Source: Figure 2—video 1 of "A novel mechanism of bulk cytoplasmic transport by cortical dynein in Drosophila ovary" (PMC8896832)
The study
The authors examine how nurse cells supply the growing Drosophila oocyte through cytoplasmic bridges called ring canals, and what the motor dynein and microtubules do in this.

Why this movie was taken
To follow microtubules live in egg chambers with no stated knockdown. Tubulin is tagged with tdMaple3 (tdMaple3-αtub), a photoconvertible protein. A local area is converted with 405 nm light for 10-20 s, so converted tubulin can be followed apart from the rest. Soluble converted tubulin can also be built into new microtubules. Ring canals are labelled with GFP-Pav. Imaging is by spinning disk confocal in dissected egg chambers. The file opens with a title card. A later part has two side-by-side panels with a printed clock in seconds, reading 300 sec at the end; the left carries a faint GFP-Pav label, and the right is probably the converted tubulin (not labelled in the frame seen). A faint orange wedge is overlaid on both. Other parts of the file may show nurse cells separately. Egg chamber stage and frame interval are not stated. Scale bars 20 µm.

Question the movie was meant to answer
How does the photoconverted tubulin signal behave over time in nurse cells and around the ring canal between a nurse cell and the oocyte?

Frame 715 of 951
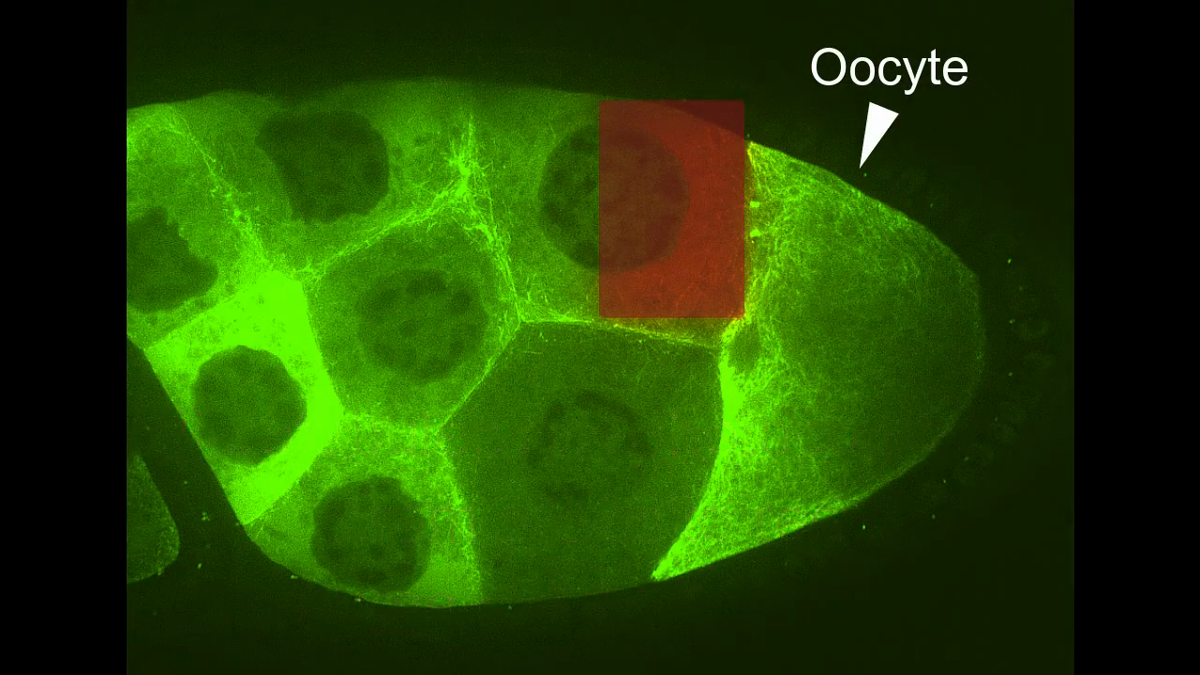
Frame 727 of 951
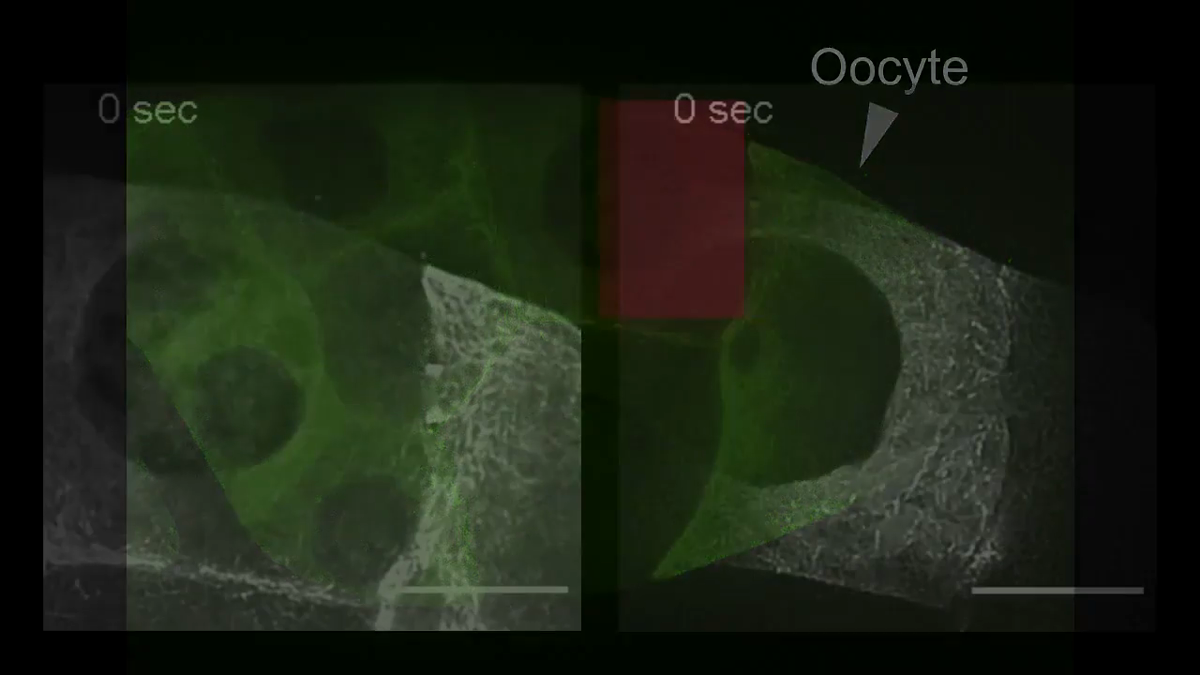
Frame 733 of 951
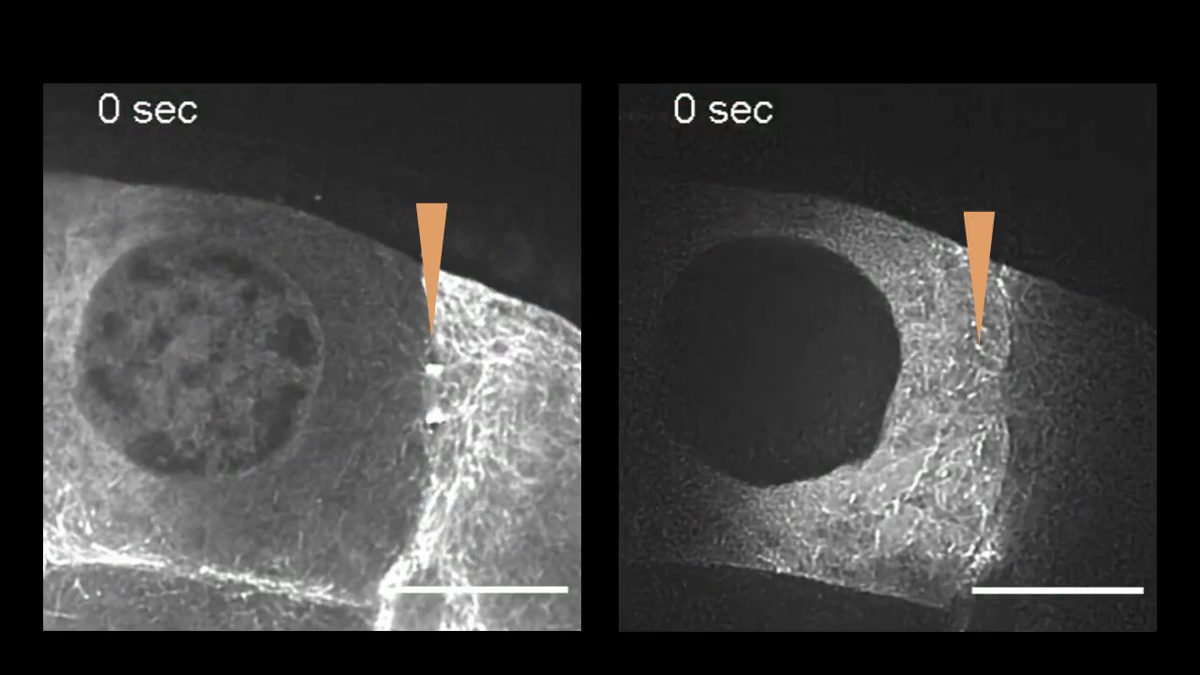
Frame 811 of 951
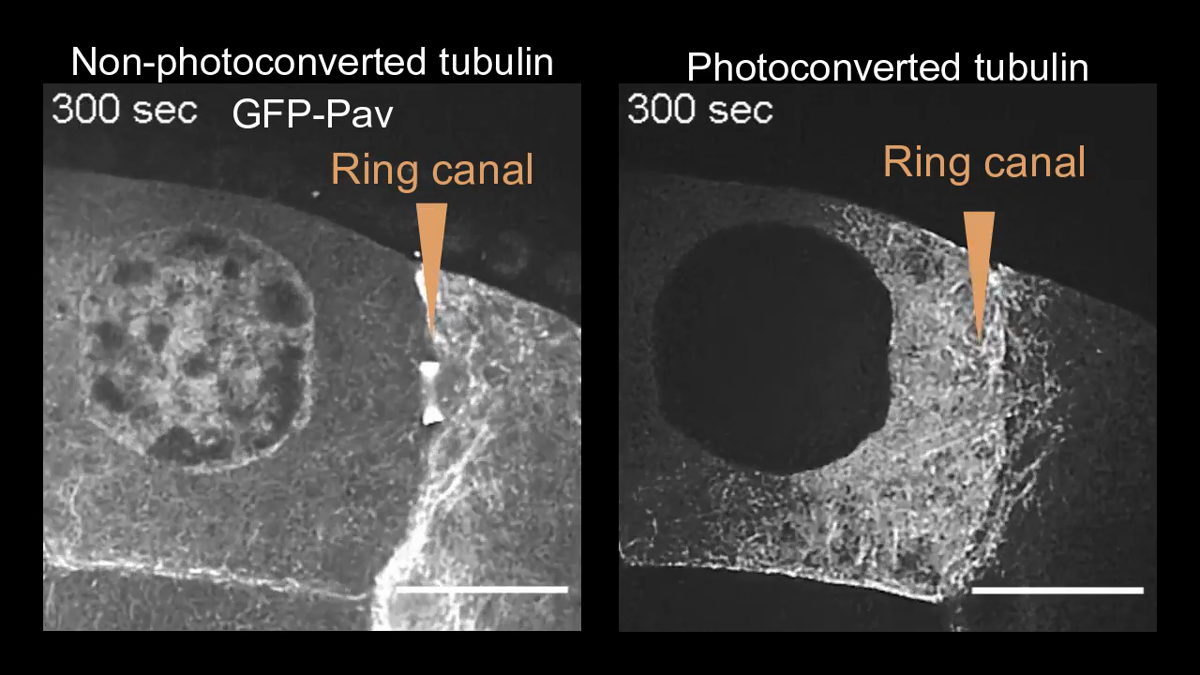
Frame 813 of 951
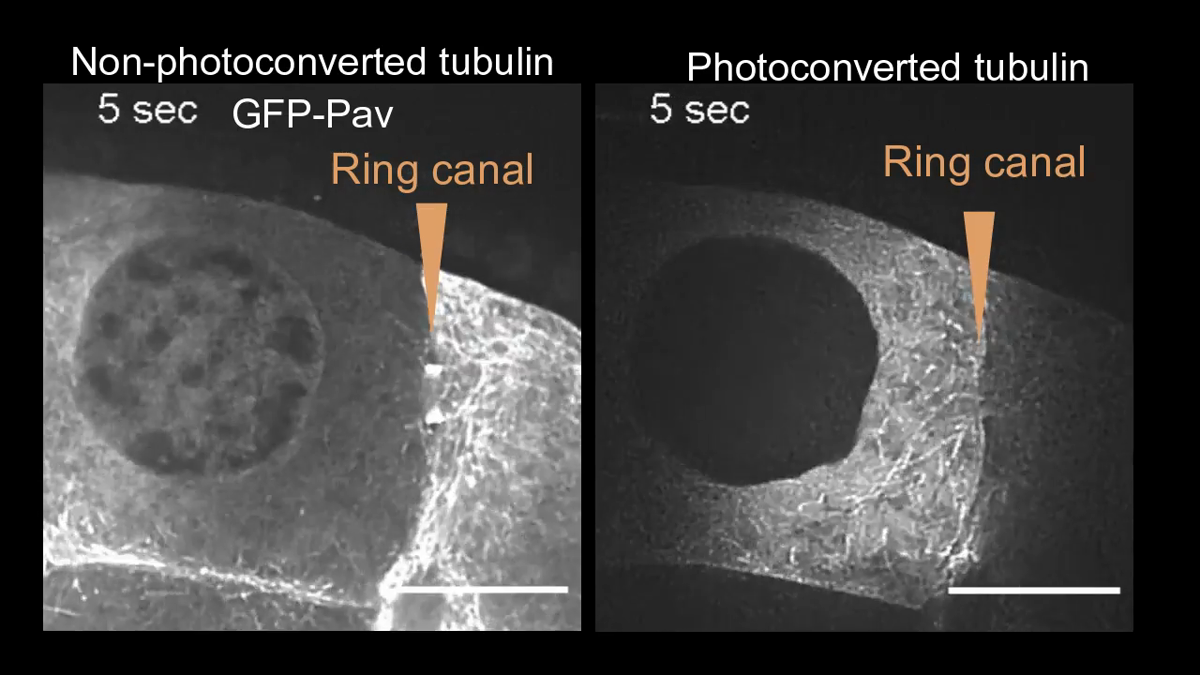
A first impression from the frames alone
Converted filament lies across the canal as an arch bulging into the oocyte, not end-on. The notes record, at about 95-110 s and again on replay, a bowed converted filament spanning the opening and bulging about 2 µm into the oocyte before short pieces spread beyond it. A microtubule slid lengthwise by motors would be expected to pass tip-first along the canal axis. An arch across the opening, convex toward the oocyte, is what a filament caught at both rims and pushed by flow, or by a crowd of polymer behind it, would look like. The orientation therefore bears on flow versus sliding, which the movie was not designed to separate. It could also be several overlapping filaments, or converted polymer lining a slightly bulging interface.

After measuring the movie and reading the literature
Bent microtubule loop at a nurse-cell bridge
In one recording, for about 15 seconds, photoconverted microtubules look like a small loop or bow at the bridge into the oocyte, but the picture cannot show whether this is one filament pushed sideways by flow or several filaments crossing.

What the arch means could not be tested: one plane every 5 s shows neither filament ends nor contact with the rim, and no particles are labelled in this canal. The count is one canal in one egg chamber, with the shape visible at 3 of 4 timepoints.

The fly oocyte is fed by nurse cells through ring canals. The first reader saw a converted microtubule arched across one canal and bulging into the oocyte, and proposed that orientation bears on flow versus lengthwise sliding.

The shape is there. With the GFP-Pav spots as reference, a bow or near-closed loop sits in the lower part of the opening at 95, 105 and 110 s, about 4 µm tall, apex about 1.5 µm past the rim centres. The description is too strong, though. At 100 s strands converge on one point instead. Converted pieces are already beyond the canal by 75-90 s. The arc score stays within its null (70th-94th percentile), opposite curvature scores higher, and two late times score more. Equally long ridges occur at other times, and the transverse bias is the same along the interface away from the canal.

Elsewhere, a rim-to-rim arch appears in 0 of 4 other microtubule movies. Cross-lying or bowed filaments are clear in one (fig3-video1), suggestive in one; Patronin-marked filaments enter mostly axially or obliquely. Measured orientation in the fig3-video1 throat is even, so bent filaments occur there but are not the rule.

Orientation alone cannot decide between flow and sliding: flow may carry a filament end-on, and a gliding filament can buckle (inference). The paper already treats gliding and flow as coupled, and reports mitochondria, Golgi and neutral GEM particles crossing. In its GEM movie I measured by eye two tracks heading oocyteward at roughly 70 nm/s, among others that were still or mixed. The caption warns that oocyte signal also includes newly built microtubules.

My best guess, at about 60%, is several curved microtubules overlapping at the exit of an active canal. Against it, the best-fit arc keeps similar geometry at six timepoints from 75 to 110 s, so a single bowed filament (about 20%) or a curled gliding one (about 15%) stays open. The nearest opened paper is the source itself, PMC8896832; what remains is a description of one brief loop. Fig. 2 and its supplement 1 were opened and do not show this canal segment. Fast 3D imaging of sparse filaments would settle it.

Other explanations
1. One filament caught at both rims and bowed by flow or by polymer behind it (about 20%). For: height about 4 µm matches the opening; geometry persists at 6 timepoints. Against: absent at 100 s; rim attachment not seen; 0 of 4 other movies.
2. One gliding filament entering tip-first and curling into a hook or loop (about 15%). For: near-closed ring at 95 s, mirrored arcs fit well; in fig3-video1 a filament enters and turns across the throat (1 of 4 movies). Against: tip not resolved.
3. Texture, sharpening or compression (about 5%). For: score within the null at every one of the four timepoints. Against: visible by eye at 3 of 4 and in all encoded copies, though these share one source.
4. Soluble converted tubulin built into new oocyte microtubules: named in the caption; could supply some pieces beyond the canal, or part of the loop. Not separable here.

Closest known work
PMC8896832 (opened, source): microtubule and bulk flow through the same kind of canal, bent microtubules that straighten without dynein. Left as new: only the description of one transient loop-like shape at one canal exit. PMC7616086 (opened in part): theory that motor force and flow bend microtubules in the Drosophila oocyte; anchored filaments, later stage, no canal. PMC6403103 (not opened, abstract only): cytoophidia transported from nurse cells to oocyte through ring canals; orientation not checked.

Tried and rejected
Patch-matching velocity at 5 s steps: near zero at the canal, forward and reverse inconsistent; it failed to find the advance visible in the kymograph, so no weight given. Structure-tensor angle: low coherence, biased by the intensity edge. Ridge orientation, checked on synthetic lines: no canal-specific transverse excess. Arc template with mirrored and shifted controls: not exceptional; best-fit geometry nevertheless persistent, which goes against my overlap reading. Same ridge measure in fig3-video1: throat 0.34/0.34/0.33, exit 0.36/0.31/0.33, nurse-cell approach 0.42/0.30/0.28 axial/oblique/transverse, so cross-lying filaments are not the rule there. Dynein-RNAi in fig2-video6: filament shape not scorable from the frames seen.

